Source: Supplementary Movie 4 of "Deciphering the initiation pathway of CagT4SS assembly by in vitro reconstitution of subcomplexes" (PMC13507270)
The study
The authors purify recombinant Helicobacter pylori proteins (CagX, CagY and CagM, made in E. coli) that belong to the Cag type IV secretion system, and study them singly and mixed, without cells, using electron microscopy, mass spectrometry and high-speed atomic force microscopy (HS-AFM).

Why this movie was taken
It is part of the basic description of CagM alone. Full-length wild-type CagM without its signal peptide (0.6 µM, in HEPES buffer with 300 mM NaCl, pH 7.5) was added to mica treated with 0.1% APTES and scanned continuously by HS-AFM at 1 s per frame. There is no fluorescent marker: colour is height, dark low and bright high, read from the bar in nm. The bar's range differs between the first frame (0 to 3.3 nm) and the last (0 to 8.1 nm), so brightness cannot be compared directly. One image panel is shown; its position on the black canvas differs between these frames, for an unstated reason. Printed clock 0.00 to 15.03 min; scale bar 100 nm in the first frame.

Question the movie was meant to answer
What does CagM look like on the surface after it is added, and does this change over time?

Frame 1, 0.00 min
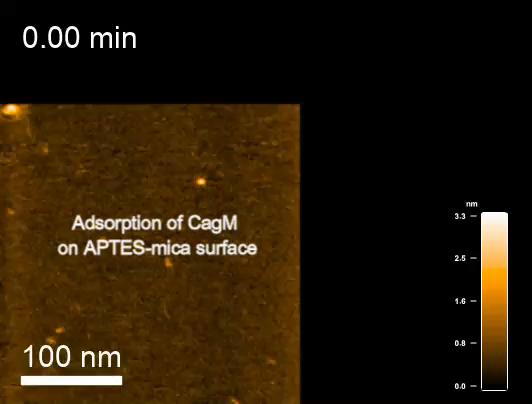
CagM is a periplasmic component of the Cag type IV secretion system, the machine *Helicobacter pylori* uses to deliver the oncoprotein CagA into gastric cells. In published structures, CagM sits with CagX, CagY, CagT and Cag3 in the outer membrane core complex, a large ring assembly (PMC7511236). Here it has been stripped of its signal peptide and of every partner, membrane and cell, so any ordering that appears must come from CagM's contacts with itself or with the surface. APTES gives mica a positively charged amine coating, which should capture CagM from solution, probably through its acidic patches. The experiment asks whether CagM stays as separate particles, associates or rearranges as it accumulates.

At time zero the surface is almost empty, so adsorption has barely begun. Most of the area is low, finely textured substrate, with only a few scattered particles. One isolated particle rises roughly 2 nm above the substrate, a larger one at the panel's edge reaches the top of the scale, and several fainter ones are lower. The small particles could be the first CagM molecules or small oligomers, but height alone cannot separate these from contaminants. No rings, filaments or clustered layer are visible, making this a useful baseline for what follows.

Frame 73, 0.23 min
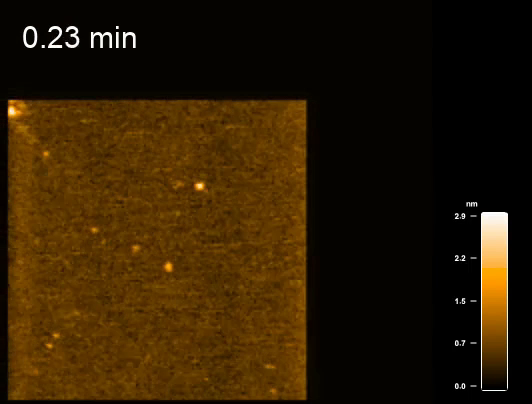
CagM has barely begun to load onto the surface: about fourteen seconds on, bare substrate still dominates, with no clear rise in coverage. The tallest isolated particle, the one nearer the centre and the pair below them keep their mutual spacing, so they are firmly held. The panel edge shifts around this fixed pattern, probably drift correction. Particles now visible in the middle are not necessarily arrivals, because the title covered that area before. One of them has nearly vanished in the latest scan, perhaps by desorbing or through poor tip tracking.

By a rough estimate, if 0.6 µM CagM had been evenly mixed and every collision stuck, this area should have captured hundreds of molecules by now. So the protein has probably not fully reached the surface, or binds inefficiently at 300 mM salt.

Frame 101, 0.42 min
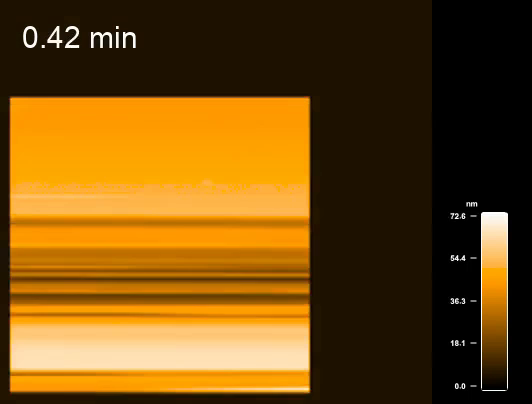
CagM cannot be read in this scan: the apparent relief of tens of nanometres runs as bands along whole scan lines, so it is a disturbance of the probe or the liquid, not protein building up. Liquid being added is a likely cause, though not shown. A faint bump remains where the tallest isolated particle sat, so that particle probably stayed bound.

An earlier jolt at 0.27 min left the firmly held particles in place. By 0.30–0.35 min the surface was readable and still nearly bare, but a ragged, smeared particle had appeared below the central one, lying farther off in each view. It may be a single weakly bound molecule or oligomer sliding or pushed by the tip, or separate brief arrivals. Short streaks at 0.35 min also suggest loose material.

If these jolts mark protein addition, the particles seen from time zero may be substrate debris and not early CagM, as I first allowed.

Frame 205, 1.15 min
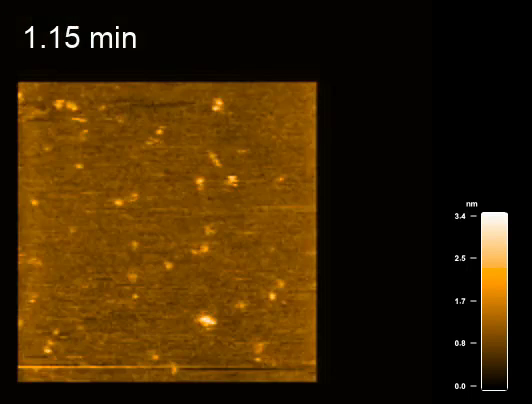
CagM has probably now reached the surface and begun binding. After the jolt the substrate was still nearly bare up to about 0.68 min, with the isolated particle, the central one and the lower pair all in place. From about 0.72 min new particles appeared, rising from roughly ten to about thirty by 1.15 min. The lag fits protein mixing and diffusing through the liquid before landing, and strengthens the view that the time-zero particles were there before CagM.

Binding is uneven. A particle that landed low in the field by 0.80 min remains to the end, changing outline. A two-lobed one seen at 0.90 min is gone by 1.02 min, having left or moved. Streaks suggest other molecules shift or detach during a single scan, perhaps helped by the tip.

Most particles rise only about 1–2 nm above the substrate, suggesting flattened single molecules or small oligomers; height cannot tell which. They remain scattered, so CagM shows no ordered assembly yet.

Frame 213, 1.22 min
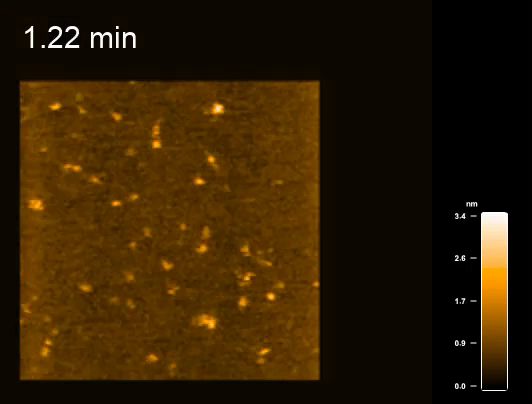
CagM binding and loss nearly balance over these four seconds: some molecules land while others leave, and the surface still holds about thirty particles, with no clear gain in number. A few newcomers lie among older particles in the lower half. The tall particle near the centre right at 1.15 min is missing by 1.17 min and stays missing, while another appears low in the field only during the disturbed scan at 1.18 min. Some contacts with the surface therefore last about a second, perhaps shortened by the tip.

Other particles hold firmly through that jolt, including the close pair left of centre and the large lower one. The latter changes from compact to broad to bent, which suggests several loosely associated molecules or one flexible body shifting. CagM still forms no shared lattice or ring.

A jolt in the middle of binding, with no sharp surge after it, weakens my earlier idea that jolts specifically mark protein addition, although a second addition cannot be excluded.

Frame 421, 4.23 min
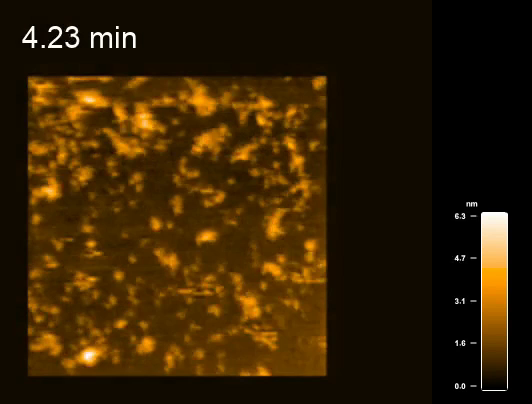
CagM has gone from scattered particles to crowded, irregular clusters, which fits self-association on the surface. Up to 1.8 min it stayed sparse, covering only a few percent of the surface while particles came and went and crept up to about fifty by 1.60 min; the authors label those at 1.33 min monomers or small oligomers, in line with the earlier reading. The movie then jumps from about 1.82 to 3.83 min, so most of the build-up went unseen, and whether clusters grew by molecules joining bound ones, by particles merging or by ready-made oligomers landing cannot be told.

The gain is real, because about a fifth of the surface is now covered although the height range has nearly doubled. Most clusters crest only about 2 nm above the substrate, little higher than the earlier single particles, and a few reach 3.5–4 nm. Most of the growth is therefore sideways, with some larger or stacked assemblies, though chance crowding and tip broadening could join neighbours.

From 3.9 to 4.23 min the central oval cluster and the tall lower one persist while others change outline, so the clusters are held but loosely organised. The slightly emptier look partly reflects the wider height range. Small particles and bare gaps remain, with no ring or lattice.

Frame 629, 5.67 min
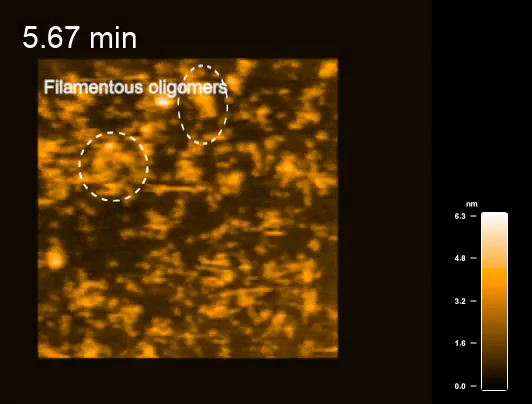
CagM is filling the surface by spreading sideways, its clusters joining into irregular, branching patches. The height range is the same at 4.23 and 5.67 min, so the gain is real: coverage climbs from about a fifth to a little over a third of the surface, in both halves of the field, and the largest joined patch grows several-fold. Most material still stands about 1.5–2 nm above the substrate. Growth is therefore mainly lateral, probably through CagM-CagM contacts, although crowding on the amine coating could also bring neighbours together.

The authors label these filamentous oligomers. The frames support elongated or curved assemblies, but not uniform fibres. Some, such as the one marked near the edge at 5.20 min, run across the scan lines, so tip streaking alone cannot explain them.

The assemblies remain pliable: the central cluster stayed in place to 4.72 min while its outline became rounder, almost hollow. Later clusters cannot be followed reliably, so exchange and rearrangement cannot be separated. Brief loop-like outlines do not establish closed rings, and no repeating lattice appears.

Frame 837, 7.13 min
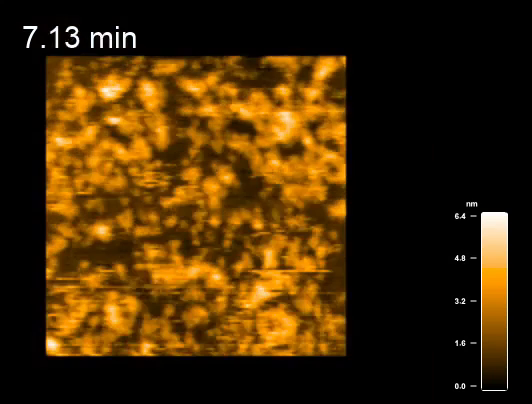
CagM now holds some curved assemblies together for over a minute, while other material around them keeps reshaping. A tall cluster with a bent arm is clear near one edge of the field by 5.92 min. By 6.40-6.65 min material almost encircles its hollow centre, and the tall part and central gap are still recognisable at 7.13 min. This probably reflects CagM-CagM contacts bending or gaining molecules, though neighbours landing beside it could also close the outline. The uneven rim argues against a defined ring with fixed subunit number. By contrast, a broad patch near the middle at 6.65 min is smaller by 6.88 min.

CagM coverage rises modestly to 6.88 min, then the gaps narrow sharply by 7.13 min at nearly the same height range. More binding and lateral joining would explain this, but a blunter tip could have widened everything at once. I earlier said later clusters could not be followed; this one can, although molecular exchange within it remains hidden.

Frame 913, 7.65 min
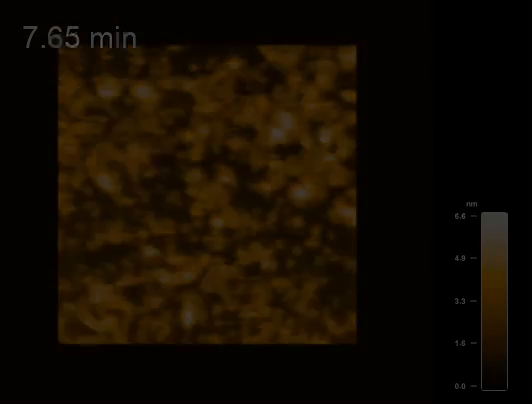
CagM closes into a nearly complete, ring-like assembly, but this one stays closed for only about ten seconds. It forms in the left half, where the authors had already marked a curved assembly in earlier views. The site is a broad, bent patch at 7.22 min; after a disturbed scan at 7.30 min it is rounder with a low centre by 7.35 min, and by 7.48 min it is a thick ring whose crest is about 42 nm across and 2 nm above its centre. From about 7.52 min its side nearer the centre of the field loosens, and by 7.65 min mainly the opposite arc remains.

A long-lived curved assembly probably gains or shifts molecules to bridge its gap, then gives way on that weaker side, perhaps helped by the tip; neighbours packing around a gap is still possible. This strengthens my earlier case for loops, but not for a stable ring of fixed subunit number. Its outer edge, nearly 60 nm across, is wider than the roughly 42-nm outer membrane cap of native complexes (PMC11024343), though the tip broadens it, so resemblance would be speculative.

Several tall clusters persist, so the ring's opening is local. Coverage shows no clear further gain; the final dimming is a video fade, not CagM loss. Small particles resolved at 7.22 min argue against lasting tip blunting.

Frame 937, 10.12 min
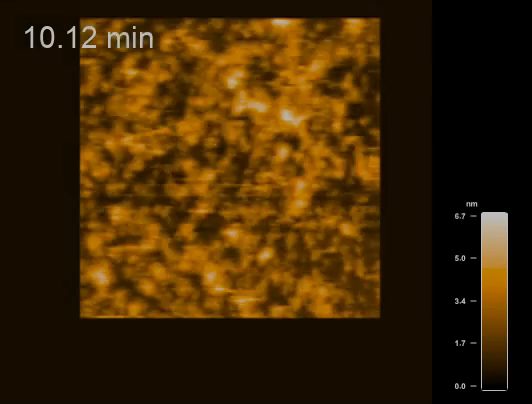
CagM now covers the surface as a crowded, irregular network, and the wide gaps of 7.65 min have broken into smaller pockets. The movie skips from 7.68 to 10.03 min, so how they filled is unseen. The height range barely changed (6.6 versus 6.7 nm), which fits infilling between existing clusters more than a thick second layer. With so little open surface left for reference, though, absolute layer thickness is uncertain. The brightening is a video fade-in.

Over the four seconds from 10.05 to 10.12 min, a short bent assembly and the tall cluster beside it hold position, probably wedged or bound by neighbours. Between 10.10 and 10.12 min, however, a tall particle left of centre disappears and a faint, streaked one above the bent assembly becomes tall. Loosely held CagM therefore probably still shifts or exchanges within the layer, perhaps nudged by the tip, as the streaks suggest. No lattice or regular ring has emerged, so coverage alone has not imposed long-range order.

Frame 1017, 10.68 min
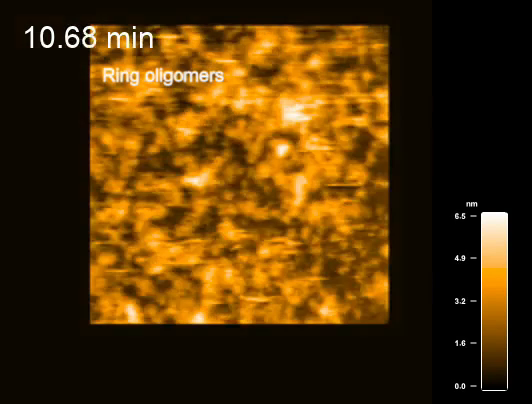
CagM is now reshaping a crowded layer more than adding to it: the height range only fluctuates (6.3-7.2 nm), coverage shows no clear gain, and the apparent brightening since 10.12 min is the fade-in.

Some material is well held. The tall cluster above and right of centre persists throughout, though it is broad and streaked at 10.68 min, and a tall particle just below it stays in place from 10.30 to 10.68 min, beside a small hollow that is clear in the last two views. Elsewhere CagM is looser: a tall patch left of centre at 10.30 min has subsided by 10.38 min, and a smaller one stands at nearly the same site at 10.68 min, suggesting local exchange or movement, possibly tip-assisted.

The authors now label ring oligomers. Small rounded outlines with low centres are clearest at 10.50 min, smaller than the ring that opened by 7.65 min, but most cannot be traced between views. CagM may be curling and closing transiently, yet crowded particles around a gap would look similar, and no uniform ring size or subunit number is resolved.

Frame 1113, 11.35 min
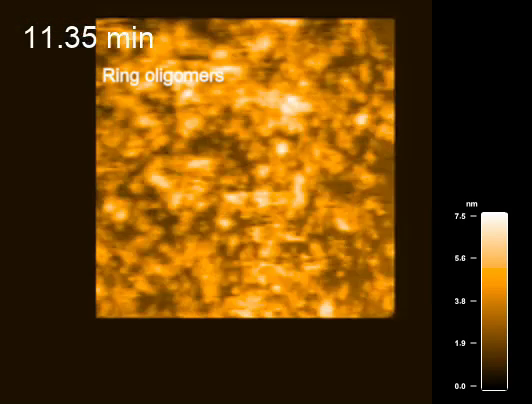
CagM is still turning over within a filled layer, with no clear gain in coverage, but it now closes into small rings that hold for a scan or two. Firmly held assemblies frame this activity: the tall particle below the high cluster, the narrow upright one beneath it and a pair near the left edge keep their positions for at least half a minute. The high cluster is less constant than I implied, shrinking at 10.78 min before becoming broad again.

Three of the sites the authors mark as ring oligomers show a closed rim around a low centre: one left of the high cluster at 11.05–11.08 min, one that includes the tall particle at 11.18–11.20 min, and one left of centre at 11.28–11.30 min. Their rims stand about 1.3–1.7 nm above the centre with crests 20–27 nm across, and each is absent a second or two later. The tall particle remains when its ring goes, so CagM probably gathers around or beside an anchored piece and then lets go, perhaps helped by the tip. Chance packing in such a rough layer can give a similar outline for one scan, so recurrence in a second scan is the stronger evidence.

Other marked sites fit less well. A broad patch at 11.22 min, about 2–3 nm above its neighbours and absent at 11.12 and 11.35 min, has no clear central hollow and was probably an oligomer resting briefly on the layer. The brief rise in height range to 9.3 nm is not lasting thickening, since it falls back to 7.5 nm.

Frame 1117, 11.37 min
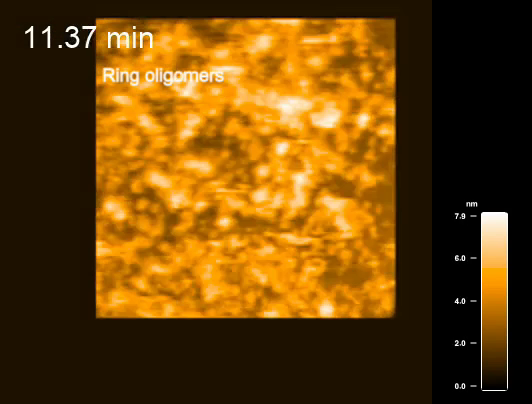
CagM exchanges or shifts within about a second at loosely held sites, while better-anchored assemblies barely move. The pair near the left edge, the slanted and elongated assemblies left of centre, and the tall particles below the high cluster all hold position. A broad, tall patch, however, appears just to the right of the high cluster, about 2-3 nm above its neighbours, and a small particle in the right half now sits in a larger, angular patch. Oligomers landing or moving across the layer would explain both, possibly helped by the tip. A gap near the lower left edge also looks filled, although uneven tracking there makes real infilling uncertain.

Beside the left-hand pair, CagM now shows a small rounded outline around a low centre, which was not clear one scan earlier. This supports the authors' ring label better than the broad patch at 11.22 min did, but one uneven outline cannot separate a closed oligomer from particles grouped around a gap.

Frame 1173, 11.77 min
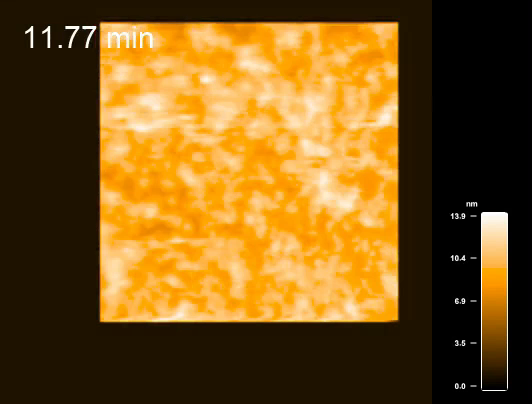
CagM keeps rearranging within the filled layer, and the apparent sudden thickening is not real. The height range doubles from about 7 to 14 nm between 11.55 and 11.70 min, but even the low gaps rise with it and gap-to-peak relief stays roughly 5 nm. A shifted zero, probably set by a very low point at the panel's edge, explains this better than a uniform new layer of protein.

The tall particle, the upright assembly below it and the hollow beside them remain recognisable, now displaced together, so the field has drifted. The angular patch also persists, becoming more compact by 11.50 min, which suggests a held but flexible oligomer. The tall patch beside the high cluster had already gone by 11.43 min.

The authors' circled oligomer is rounded with only a faint low centre; by 11.55 min smaller ring-like outlines occupy that area, then become unclear. Ring closure therefore still looks transient. By 11.77 min outlines are broader and a streaked raised patch lies in the upper left, perhaps loose CagM or poorer tip resolution.

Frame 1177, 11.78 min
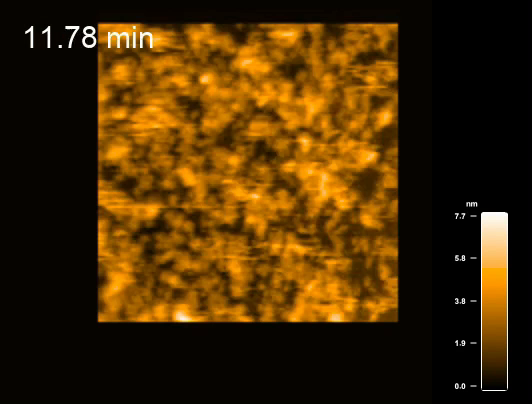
CagM's filled layer is essentially unchanged over this one second: the fall in height range from 13.9 to 7.7 nm is the zero resetting, not protein leaving. Gaps and peaks drop together by several nanometres while local relief stays roughly 4-5 nm, which supports the earlier view that the layer never suddenly thickened.

The anchored CagM assemblies ride through this shift. The small tall particle in the upper left, the slanted assembly left of centre, and the upright assembly beside its hollow all keep their places, probably held by neighbours and the amine coating.

Looser material changes. The streaked patch in the upper left remains but stands less far above its surroundings, and a tall particle is now distinct just above the hollow. CagM shifting or exchanging could explain both, though new streaks at the left edge show that tip tracking is still uneven. Finer outlines have returned, so the broadening at 11.77 min was probably mostly poorer imaging, not molecules merging. No clear closed ring stands out.

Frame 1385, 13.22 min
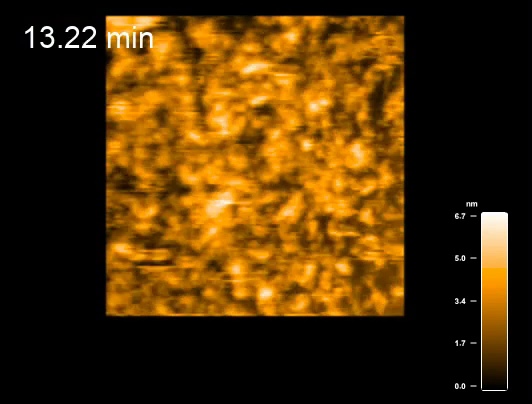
CagM keeps remodelling the filled layer without thickening it: the height range only fluctuates between about 6.3 and 8 nm, and no sustained gain in coverage is visible. The wider low pockets in the lower left at 11.78 min look narrower by 12.03 min, but hollows reappear there by 13.22 min, so this is not clear infilling.

The upright assembly beside the hollow stays recognisable to 12.27 min. A broader, curved assembly occupies nearly the same site at 12.75 and 13.00 min, then is no longer distinct. CagM-CagM contacts may have bent or extended one oligomer, though neighbours could have packed against it or replaced it.

Closed shapes come in two kinds. Raised, rounded outlines are brief: loops in the upper half at 12.03 min cannot be found at 12.27 min, and two rounded bodies right of centre, clearest at 12.87 min, have dissolved by 12.88 min. A shallow pocket near the right side, by contrast, stays enclosed by an uneven rim of CagM from 12.25 to 12.75 min, so contacts around a gap can last half a minute when neighbours hold them in place. A tall cluster left of centre, evident at 13.00 min, remains and appears broader at 13.22 min, perhaps gaining loosely held CagM, although nearby streaks mean the tip may exaggerate its width.

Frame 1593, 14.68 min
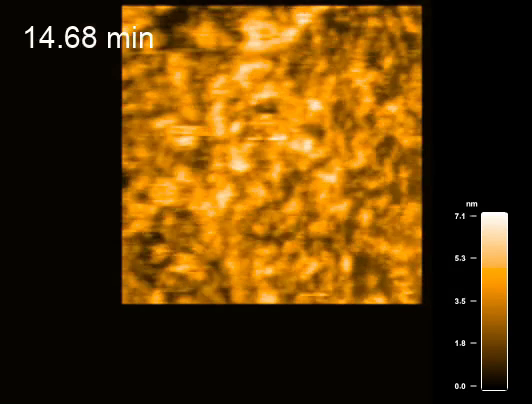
CagM closes into a distinct ring right of centre and opens again within about five seconds. Nothing ring-like surrounds the small tall particle there at 13.28 min; from 13.30 to 13.37 min a raised rim encloses a low centre, complete on every side at 13.33 min, with its crest about 21 nm across and 1.7 nm above the centre. By 13.38 min the rim breaks into the neighbouring material, while the tall particle stays to the end. Recurrence over several scans makes this the best ring so far, though which molecules form it, and whether the tip hastens its loss, cannot be told. A smaller, fainter ring in the upper right appears only at 14.28–14.30 min, and a loop-like outline below centre only around 14.43 min, so closure remains short-lived.

Elsewhere CagM keeps swapping or shifting within a layer that is no longer growing: the height range fluctuates around 7.4 nm without a trend, and low pockets remain in the lower right. A tall particle near the lower edge is present throughout, and a short assembly in the upper half and the small hollow below it are still there at 14.68 min. Just above the tall cluster left of centre, a rounded particle with a faint low centre, clear by 13.47 min, is more compact by 13.70 min and persists. It may be an oligomer that landed or closed up.

The cluster left of centre narrows, broadens at 14.20 min, then shrinks again, so its earlier broadening was not steady growth. A raised patch at the upper edge has broadened by 14.68 min, but a scan-line break beside it makes CagM gain uncertain.

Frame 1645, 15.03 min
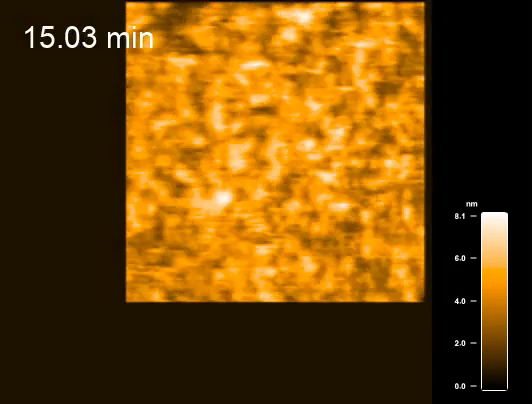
CagM ends the movie as a filled but mobile layer: anchored assemblies last, while looser material changes within seconds. The hollow in the upper half keeps its place, as does the tall cluster left of centre, which broadens again by 15.03 min and probably holds extra CagM only loosely. The raised patch at the upper edge shrinks to two particles by 14.75 min, so its broadening was temporary. A tall slanted particle below and right of centre at 14.75 min, and a broad patch in the upper right at 14.85 min, are absent in the views either side, which fits brief landing or sliding, perhaps tip-assisted.

The roughly 1 nm rise in height range is probably mostly a baseline shift, so it does not show thickening. A small ring-like outline at 14.75 min has gone by 14.78 min. Overall, CagM went from scattered particles to a crowded, irregular network without partners, consistent with self-association, but these frames establish no lasting uniform ring or lattice.

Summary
CagM is a component of the *H. pylori* Cag secretion machine's outer membrane core complex. Here it is alone, so order can come only from CagM-CagM or CagM-surface contacts. The surface was almost bare until about 0.68 min. From 0.72 min scattered particles landed, some leaving within seconds, with about thirty present at 1.15-1.22 min and about fifty by 1.60 min. When the movie resumed at 3.83 min after a two-minute cut, CagM formed irregular clusters cresting mostly about 2 nm above the substrate, which joined sideways into branching patches by 5.67 min, as coverage rose from about a fifth to over a third. One curved assembly closed into a thick ring at 7.35-7.48 min and had opened by 7.65 min. After a second cut (7.68-10.03 min), a crowded network filled the field. From then to 15.03 min coverage showed no sustained gain: anchored assemblies lasted while looser material shifted or exchanged within seconds. Smaller rings closed within this layer for one to five seconds, most clearly at 13.30-13.37 min. The apparent thickening at 11.70-11.77 min was a shifted height zero, because gaps and peaks rose together.

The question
The movie answers this partly. The change over time is clear: CagM goes from separate small particles (1.22 min) through clusters (4.23 min) and joined, curved patches (5.67-7.13 min) to a filled, irregular network (10.12 min) that is still remodelling at 15.03 min. What the assemblies are is less clear. The authors label monomers or small oligomers, then filamentous and ring oligomers. The frames support elongated and curved shapes and short-lived rings (7.48, 11.18, 11.28, 13.33, 14.30 min), but no uniform fibre, lasting raised ring or subunit number. Single-scan outlines can arise by chance in so rough a layer; the rings that recur over several scans are stronger evidence. Self-association is likely, but crowding on the amine coating could contribute. The cuts hide much of the growth.

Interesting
1. CagM rings close and reopen within seconds: a large one with a crest about 42 nm across (7.35-7.65 min), and several with crests near 21 nm (11.18, 11.28, 13.33, 14.30 min). At 11.18 and 13.33 min a tall, anchored particle remains after the ring goes, so an anchored piece may seed closure. Its self-contacts may be flexible and need partners such as CagX to lock a ring. Ring-like shape: fairly sure at 7.48 and 13.33 min, less so elsewhere; a preferred size, seeding and need for partners: guesses. Test by adding CagX or CagY, mutating predicted CagM interfaces, measuring many rings and repeating at lower scanning force.

2. CagM spreads sideways, then stops gaining coverage, without a clear thick second layer. Self-contacts may favour the plane of the surface, or the amine sites may simply fill. Fairly sure of the pattern, unsure of the cause, since absolute thickness is uncertain late on. Test with a non-associating control protein, other coatings and a scratched reference patch.

3. Anchored and mobile CagM coexist (11.12-11.37, 13.47-15.03 min). Larger assemblies may be held by more contacts, while loose molecules exchange; even an enclosed shallow pocket lasted half a minute (12.25-12.75 min) while raised rings nearby came and went. Moderately sure of two behaviours, but the tip may drive some movement. Test by washing out free CagM, varying salt and scan rate, and tracking single labelled molecules by fluorescence without a tip.

